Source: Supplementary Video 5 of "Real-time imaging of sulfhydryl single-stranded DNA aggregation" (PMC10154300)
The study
The authors use in situ liquid-phase transmission electron microscopy to follow synthetic single-stranded DNA carrying a sulfhydryl (-SH) group at both ends (SH-ssDNA), and ask what disulfide bonds do to its assembly and structure. There are no cells.

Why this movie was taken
It is a view of a few individual SH-ssDNA macromolecules in PBS, sealed as a liquid layer about 100 nm thick between 10-nm silicon nitride membranes, at 60 electrons per square ångström per second. No label or colour marker is described; this is a single greyscale TEM panel with low contrast and strong noise. Scale bar 10 nm. Playback is stated to be 6 times real time, with one frame per second also stated; no clock is printed. The DNA concentration for this movie is not stated. The main text and the supplementary list disagree on how many macromolecules Videos 5 and 6 each follow, so the number to track here is uncertain.

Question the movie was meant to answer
How do the positions, spacing and shapes of neighbouring SH-ssDNA macromolecules behave over time in liquid?

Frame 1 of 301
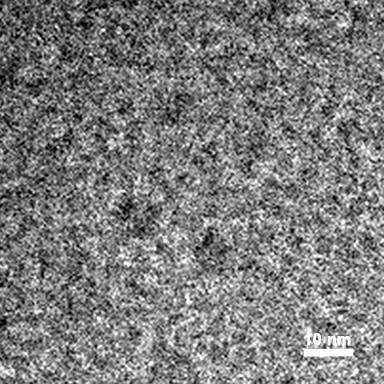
Single-stranded DNA is a flexible, negatively charged chain that bends within a few nucleotides; in PBS, salt screens its phosphates enough for it to coil compactly, while base stacking and transient pairing add local order. Each strand here carries a thiol at both ends, so oxidation could close one strand into a loop or join neighbours through disulfides. That should alter how freely the chains change shape and whether they stay together, which is what following their spacing and outlines can test. In free water a coil this small would diffuse out of view in far less than a second, so any molecule that can be followed is probably held back by the membrane, by slow liquid next to it, or by its neighbours.

At the start, the best candidates are two diffuse dense patches near the middle of the field, each roughly 6–9 nm across and about 18 nm apart centre to centre, consistent with separate, loosely coiled molecules or small clusters. Unstained DNA scatters only slightly more than water, mainly through its phosphates and associated ions, so fainter patches above them and toward the field's edge could be noise. No strand path or disulfide is resolved. The beam also makes radicals that can oxidise thiols or cut DNA, so later changes may not be purely thermal.

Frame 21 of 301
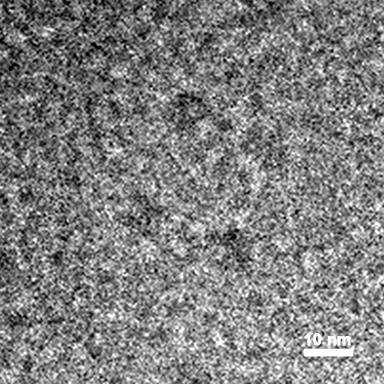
The SH-ssDNA molecules stay separate and move only a few nanometres, so they are strongly slowed or held rather than freely diffusing. The two central patches move the same way, the right one by about 2 nm and the left by about 1 nm, so their spacing widens only from about 18 to 19 nm. A common shift of about 1–1.5 nm in the same direction is shared drift, and most of the motion is just that. If frames are about a second apart, this is many millions of times slower than free diffusion of such a coil. Adsorption to the silicon nitride would explain it, but particles in liquid cells have been reported to diffuse seven to nine orders of magnitude slower than in bulk even when mobile, which was put down to ordered, viscous liquid at the charged windows [PMC7029903].

The upper patch, which I called possible noise, recurs in nearly the same place and is a third molecule; a fourth, to its right, is fainter but also recurs. Another enters at the upper part of the left margin and one sits at the lower edge. Their outlines flicker from view to view, but empty liquid flickers as much, so no change of coil shape can be read yet. No pair merges, giving no sign of intermolecular joining.

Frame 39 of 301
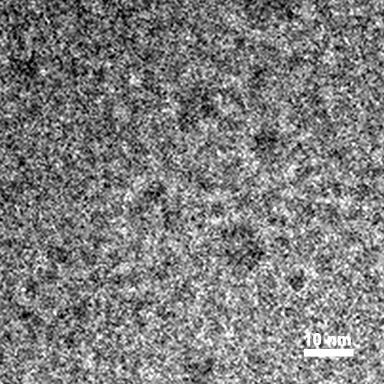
The SH-ssDNA molecules keep their arrangement: four separate patches hold nearly the same layout, and the central pair stays about 19–20 nm apart, the widest it has been, with only about half a nanometre of further widening. The patches shift together by about 1–2 nm in one direction, so nearly all of their travel is stage or membrane drift. Stable spacing fits chains held at the silicon nitride or in slow liquid beside it; a flexible single strand bridging them would also limit separation, but no link is visible and the gap between them is as pale as the open liquid.

The fourth patch recurs beside the upper one as densely as its neighbours, so it is a real molecule. The patch near the lower edge and one at the upper left also recur throughout, making at least six.

Within these fixed positions, the right central molecule averages about 7–8 nm across. Its apparent rounding and condensing between single views is no larger than the flicker of empty liquid, so it gives no evidence that the coil is folding. The small dense spot beyond it shows in one view only and is probably noise.

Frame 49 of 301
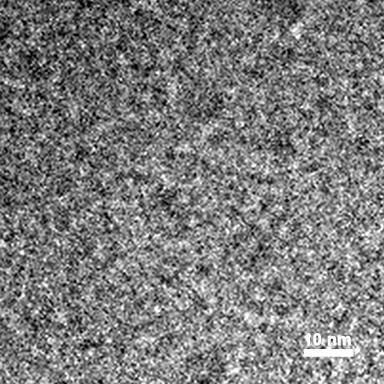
The SH-ssDNA molecules remain in their separate places; none visibly joins or leaves, and the central pair is about 18.5–19 nm apart, a little under its widest. The upper pair, the right central molecule and the left one all move about 1–2 nm in a similar direction, so shared drift explains most of the motion. The patches at the lower edge and upper left persist, confirming them as molecules.

All the patches weaken together by about a fifth in the last few frames. Independent coils would not loosen at the same moment, so a change in focus or liquid thickness is likelier than uncoiling, and the loss of the right central molecule's compact outline at the end is probably part of it. Beam cutting of the chains is also possible, though no fragments are resolved. The small dense spot beyond this molecule is gone, as expected of noise.

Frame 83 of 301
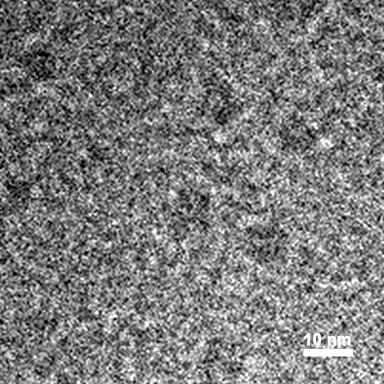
The SH-ssDNA molecules stay apart, but the central pair begins to draw closer. The left one travels about 4–5 nm while the right one moves only about 2.5–3 nm, little more than the shared drift, so their spacing falls from about 18.5 to 17 nm. The change is gradual and comes mostly in the second half. A chain that rebinds step by step along the silicon nitride, or a weak attraction acting through slow liquid, could do this. Joining is not indicated, since the gap between them stays as pale as open liquid. The upper and fourth molecules hold their distance at 16–17 nm.

The patches regain density, so the earlier fading was reversible, favouring a focus or liquid-thickness change over beam cutting. The pale middles that appear in single views are no stronger than noise produces in a filled patch. A molecule at the left edge drifts into view, and the upper-left one is now well inside the field.

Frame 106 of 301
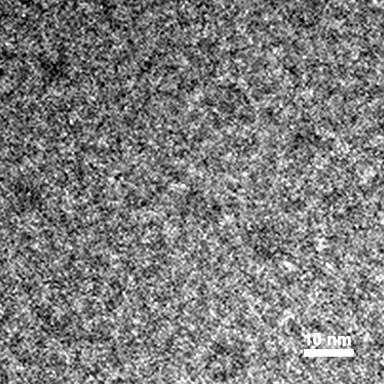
The central SH-ssDNA pair keeps approaching, from about 17 to 15 nm, while every other molecule keeps its place in the layout. The upper, fourth and left-side molecules shift about 2–3 nm the same way, mostly shared drift. The left central molecule goes along with them or slightly farther, whereas the right central one lags behind the drift, so it is this relative motion that closes the gap. The upper and fourth molecules stay about 16 nm apart and the upper-left and left-edge pair about 25–26 nm, so the approach is local to the central pair rather than a shrinking of the whole field.

The space between the two still looks like open liquid, so nothing joins them yet. Slow sliding or repeated rebinding on the silicon nitride would explain so gentle a motion, and an attraction between the chains is possible but not shown. The right central molecule's irregular, two-lobed or tilted outlines in single views come and go no more than noise in empty liquid does. The lower and left-edge patches persist, supporting them as real molecules.

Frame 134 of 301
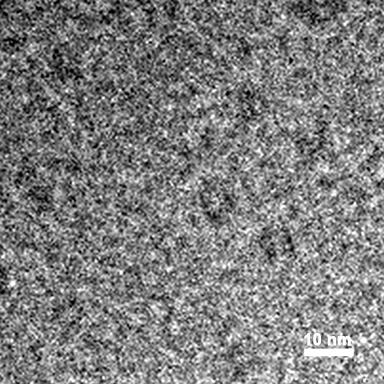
The SH-ssDNA molecules remain separate, the central pair closes slightly further, and its left member takes on a more open look. Their centres go from about 15 nm apart to a little over 14, with no real dip below that. The upper, left-edge and lower molecules shift about 3–4 nm the same way, so most travel is still shared drift.

The left central molecule is about 7–8 nm across; through most of the interval it is filled, and in the last few frames its rim is dense around a paler middle. The right one shows a weaker version of this. Because the left molecule's pale middle holds over several consecutive frames while compact molecules elsewhere stay filled, it is hard to put down to noise or to a uniform defocus. A chain whose segments fan outward could do this. Intramolecular disulfide closure would favour such a loop, but no bond is resolved. The gap between the pair persists, so joining remains unsupported.

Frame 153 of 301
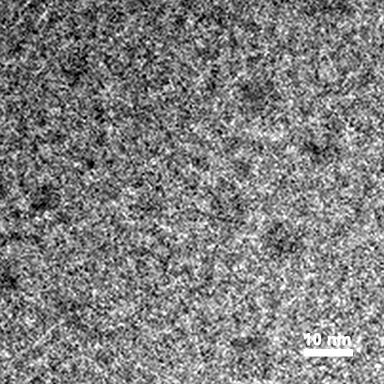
The SH-ssDNA molecules stay separate, and the central pair's approach slows: its spacing goes only from about 14.3 to 13.9 nm. The pale gap between the two is still clear. Most patches drift about 1.5–2.5 nm the same way, and another dense patch edges into view at the lower left margin, a further molecule carried in by drift.

The left central molecule keeps its open look for about the first ten frames, a dense rim some 7 nm across around a pale middle, and then fills in. So it stayed open for roughly ten seconds in all before closing up, which is longer than view-to-view flicker but short of a permanent ring. Held flexible chains opening and folding back could do this; a disulfide-closed loop could also crumple. The right one is more weakly pale-centred over much the same time. The faster changes in density of these two and of the left-edge molecule do not exceed the noise of empty liquid.

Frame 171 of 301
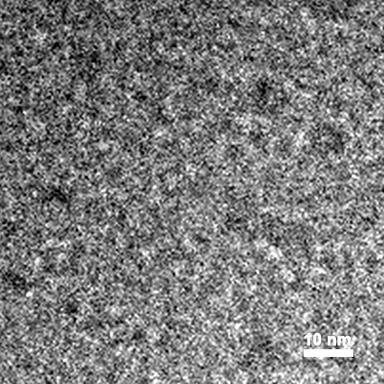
The central SH-ssDNA pair resumes its approach, from about 14 to 12 nm, and the gap between them starts to fill. Early on, the space between the two is as pale as open liquid; by the last part of the interval it has darkened noticeably, so outer segments of the two chains are probably beginning to reach across. The right central molecule, though faint in single views, is still there: over the interval as a whole it is as dense as its neighbour, both being somewhat weaker than before, as expected if their mass is spreading into the space between. It has neither left nor been destroyed.

The upper and left-edge molecules keep their density, so a uniform focus change is unlikely. The left central molecule is only weakly pale in the middle and shows no stable loop. The other molecules shift about 2–3 nm the same way, mainly through drift. The patch at the lower left margin now sits just inside the field and is a real molecule.

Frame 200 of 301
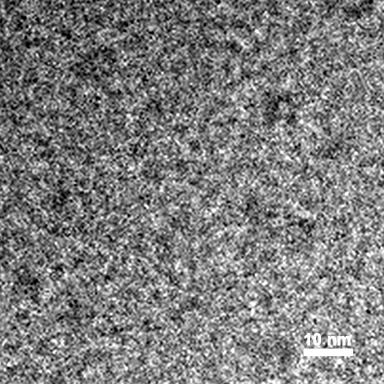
The central SH-ssDNA pair becomes joined in projection: density now bridges the two patches, giving a dumbbell, while their centres close from about 12 to 10 nm. Both ends of the dumbbell stay visible throughout, so the right molecule persists at its expected site and has neither detached nor been cut up. Beyond the shared drift of about 2 nm, the left molecule moves toward the right one and the right one edges back to meet it.

With patches 6–8 nm wide at this distance, outer segments of the two chains should overlap, so contact, transient base pairing or a first disulfide are all possible; lying at different heights in the liquid would look the same. The bond itself is not seen, but a bridge that lasts through the interval is more than a chance overlap in one noisy view.

Elsewhere the layout holds. The upper and left-side molecules move about 2–3.5 nm, mostly with the drift, and the upper and fourth molecules stay about 15 nm apart with a pale gap, so the bridging is not a general loss of contrast. The lower molecule persists.

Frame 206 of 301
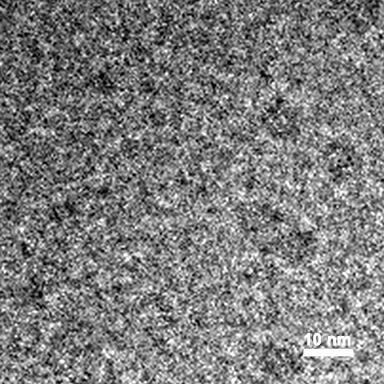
The central SH-ssDNA pair stays bridged over this short interval, with its centres about 9.5–10 nm apart and no abrupt step. The faint density between them is the continuing bridge rather than a new event, and it still does not tell overlap from a disulfide link.

In the last frame the whole field is displaced by about 2 nm. The upper, fourth, left-edge and lower molecules all go the same way, so this is a jolt of the stage or membrane rather than movement of chains. The slow shared drift has otherwise nearly paused. Brief rounding, pale middles or tightening of the right central and upper-left molecules in single views are no stronger than noise, so they do not show chains opening or folding.

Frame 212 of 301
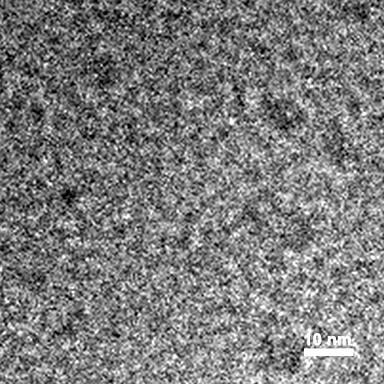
The central SH-ssDNA pair remains one bridged, elongated body with its two centres about 9.5 nm apart. Density runs between them along the sides, with a slightly paler middle, so the two coils look as if their segments meet at the edges before their centres do. Segments of both chains probably overlap, either touching or lying at different heights in the liquid. The separation argues against tight compaction, but a disulfide between flexible ends could still allow it.

The field springs back at once from the one-frame jolt that displaced it by about 2 nm, so the molecules were never moved relative to one another. With that removed, the upper and fourth molecules shift only about 1 nm and stay about 14 nm apart, slightly less than before. The left-edge molecule is a compact patch about 5 nm across, the same size it has had since it came into view, so it is a smaller or more tightly coiled chain rather than one that has just collapsed.

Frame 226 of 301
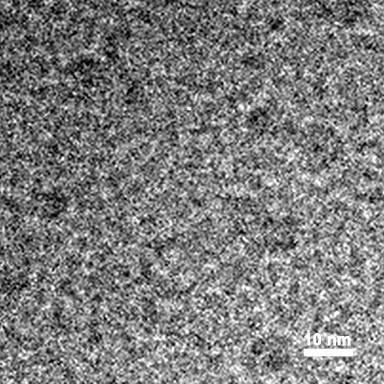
The central SH-ssDNA pair continues to draw together as one bridged body, its two dense ends now about 9 nm apart. The right end is the denser, but the left one is still present over the interval as a whole, so the left chain has not vanished. Flexible segments probably intermingle or lie over one another in the liquid, perhaps with transient base pairing; a disulfide could hold such a contact but is not resolved.

A second approach is now under way: the upper and fourth molecules, steady at about 15–16 nm for most of the movie, are down to 13–14 nm, mainly because the upper one moves toward the fourth. A pale gap still parts them.

In the last frame the whole field is thrown about 3.5 nm sideways. All molecules share this shift, so it is a stage or membrane jolt and not slippage. The left-edge molecule stays compact, about 5 nm across, and the upper-left one keeps its place; single-view arcs and looser outlines there are within the noise.

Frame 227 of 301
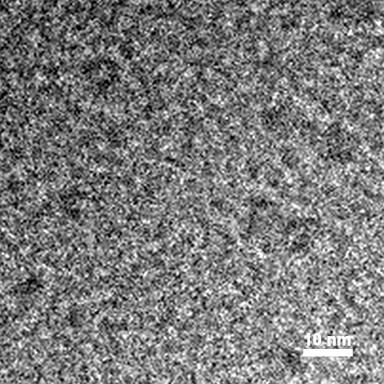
The SH-ssDNA molecules all shift together by about 3–4 nm in this single-frame step, in nearly the same direction, and so return to where they were before the frame just past. Separate chains slipping on the silicon nitride would not move in step, so this is the membrane or stage springing back from a one-frame jolt, and the arrangement of the molecules is unchanged.

The left part of the central pair shows again as a small, irregular patch up and to the left of its denser neighbour, about 9–10 nm away. This fits the bridged, two-ended body of the preceding frames, so neither chain had been lost nor had the two fully merged. One noisy view cannot say whether a disulfide links them.

The molecule at the lower left margin is a compact, dense patch about 5 nm across. It is back where it was before the jolt pushed it toward the margin, so it has not newly gathered.

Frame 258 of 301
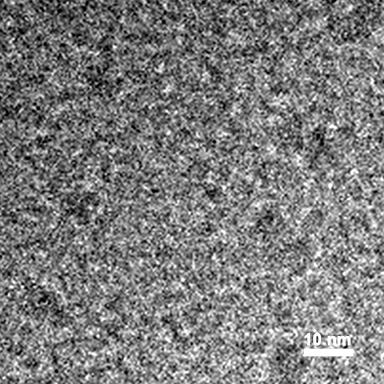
A second pair of SH-ssDNA molecules joins: the upper and fourth molecules close from about 13 to 7.5 nm, and the gap between them fills early in the interval, leaving one slanted, elongated band. The upper chain is therefore not lost; it has moved in beside the fourth, which itself barely travels. As in the central pair, outer segments meet first and the centres follow. Here it takes only tens of seconds, faster than the central pair's slow approach.

The central pair contracts further, from about 8.5 to 7 nm between its two dense parts, so it is becoming a single rounder body with a weakly paler middle. Neither member needs to have slid onto the other's site. Attraction at short range through base pairing or disulfides could drive both events, but the bonds are not resolved and overlap at different heights remains possible.

The jolted field stays settled. The left-edge molecule moves about 1.5 nm with the drift, while the lower-left one moves about 4 nm inward, about 2 nm more than drift, so it probably slips. These two and the upper-left molecule remain single and do not approach one another.

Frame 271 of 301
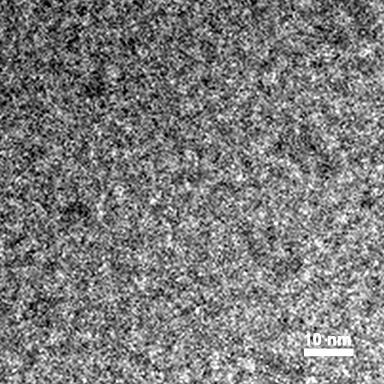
The merged central SH-ssDNA body takes on a ring-like form: a dense rim about 7 nm across, measured rim to rim, around a pale middle. It appears over many consecutive frames while the compact upper-left and left-edge molecules stay filled, so neither noise nor a uniform defocus explains it well. The two dense parts seen in single views, about 7 nm apart, are opposite sides of this rim, so they need not be two separate coils. Chains joined end to end into a larger closed loop, as paired disulfides would allow, would look like this; two coils touching at their edges around a gap would too, and no bond is resolved.

The upper and fourth molecules remain together as one slanted band about 7 nm between its dense ends, with no lasting pale centre yet. The molecule at the upper right margin begins to show a pale middle as it comes into view.

The shared drift now turns in a new direction, carrying the molecules about 1–2 nm. The left-edge, upper-left and lower-left molecules keep their sizes; their flicker in single views is no greater than noise.

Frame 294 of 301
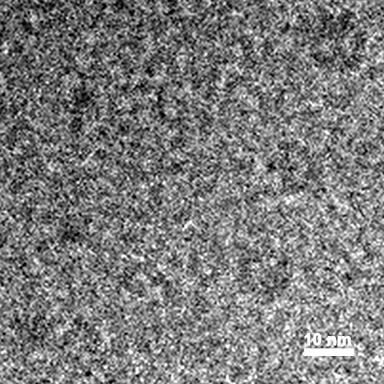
A large SH-ssDNA ring is now in view near the upper right margin: a dense rim about 7–8 nm across, rim to rim, around a pale middle, about 10–11 nm in all. It had lain at the margin and the drift carries it in. Its open form lasts throughout the interval, about 20 frames, so it is far more stable than a flicker, while compact molecules at the same moments stay filled. A closed chain, or several joined into a circle, would hold such a shape; a disulfide would be a natural clasp, though it is not resolved and defocus could deepen the pale centre.

The merged central body also stays rimmed around a pale middle for most of the interval, though its rim is uneven and may be open on one side, and its two densest parts stay about 7 nm apart. The slanted band from the upper and fourth molecules shortens into one body with dense ends about 7 nm apart and, late on, perhaps a pale middle of its own.

All the molecules, merged and single, shift about 4–5 nm in much the same direction, so shared drift explains nearly all the travel and neither merged body comes apart.

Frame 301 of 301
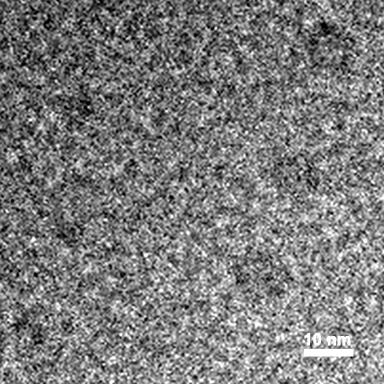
The SH-ssDNA molecules end the movie with both merged bodies intact and the single molecules still at their sites. The upper-left, left-edge and lower-left molecules and the former upper pair keep their layout to within about 1–2 nm.

The molecule near the upper right margin still has a dense rim, about 7–8 nm across, around a paler middle, so this open form has now lasted some 30 frames. The central body is broad, with two dense parts about 7 nm apart and a paler middle between them, as expected of an uneven ring or of two chains meeting at their edges. The former upper and fourth molecules form one patch that is not much larger than the central body.

The single molecules' tightening, fading and splitting from one view to the next are no greater than noise, so they do not show chains folding. Lasting contact and a lasting ring are both what disulfides would favour, but base pairing or plain overlap could also hold the chains together, and no bond is resolved.

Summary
SH-ssDNA is a flexible, negatively charged chain that salt lets coil compactly. Free coils would leave the view almost at once, so these are probably held at the silicon nitride or in slow liquid beside it; diffusion in liquid cells has been reported to be seven to nine orders of magnitude slower than in bulk [PMC7029903]. If one frame equals one second, the movie spans about 300 s and a total of about 18,000 electrons per square ångström, so beam chemistry may contribute.

About nine patches recur, the single ones about 5–7 nm across. Most travel is shared drift, plus one-frame jolts of 2 nm (frame 206) and 3.5 nm (frame 226) that reverse at once. Beyond drift, two pairs merge in projection. The central pair's spacing is about 18 nm (frame 1), 20 nm (frame 35), 17 nm (83), 15 nm (106), 14 nm (134–153), 12 nm (171) and 10 nm (200); density bridges it from about frame 170, and its dense parts end about 7 nm apart in one body. The upper and fourth molecules stay 15–16 nm apart until about frame 180, then close from 13 to 7.5 nm and bridge between about frames 226 and 258. Late on, the central body and a molecule at the upper right show dense rims around pale middles.

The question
The movie answers it partly. Positions: single neighbours keep their layout and drift together (frames 21–171). Spacing: the central pair narrows steadily after about frame 50, bridges (frames 171–200) and does not separate again; the upper and fourth molecules do the same later (frames 227–258), while the upper-left and left-edge molecules stay 25–28 nm apart. This agrees with the supplementary list, which describes the video as merging of disulfide-closed circles. Shapes: flicker between single views is no greater than in empty liquid, so it says nothing about folding, but pale-centred outlines that hold over many frames are real features of the image (left central molecule, about frames 131–144; merged central body, from about 259; upper right molecule, from about 269). No strand path or disulfide is resolved, so the movie cannot show what holds the chains together, and overlap at different heights is not excluded.

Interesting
First, approach is selective and one-way. The two pairs that start about 18 nm apart both merge, the first at about 0.06 nm per second and the second faster once under about 13 nm, while pairs more than about 19 nm apart do not. Attraction at short range, by base pairing or disulfides, could do this, as could chance with so few pairs; a slight convergence of the whole field is far too small. Confidence is moderate that they merge in projection and low about the cause. Compare many pairs after drift correction, with thiol-free or reduced strands.

Second, merging goes edge first: a bridge forms while the centres are still 11–12 nm apart, and the central body then becomes ring-like, about 7 nm from rim to rim, rather than a compact blob. Two loops opening into one larger circle would do this, with low to moderate confidence. Tilted views or a focus series would separate a ring from two touching coils.

Third, open rings can last: the upper right one holds for about 30 frames while compact neighbours stay filled, which argues against a uniform defocus. In the paper's Video 7 a single molecule also goes from a filled patch to a ring and then an arc. Confidence that the outlines are real is moderate, and that a disulfide closes them is low. Compare strands with two, one or no thiols, with and without reductant, at several focus settings and lower dose.

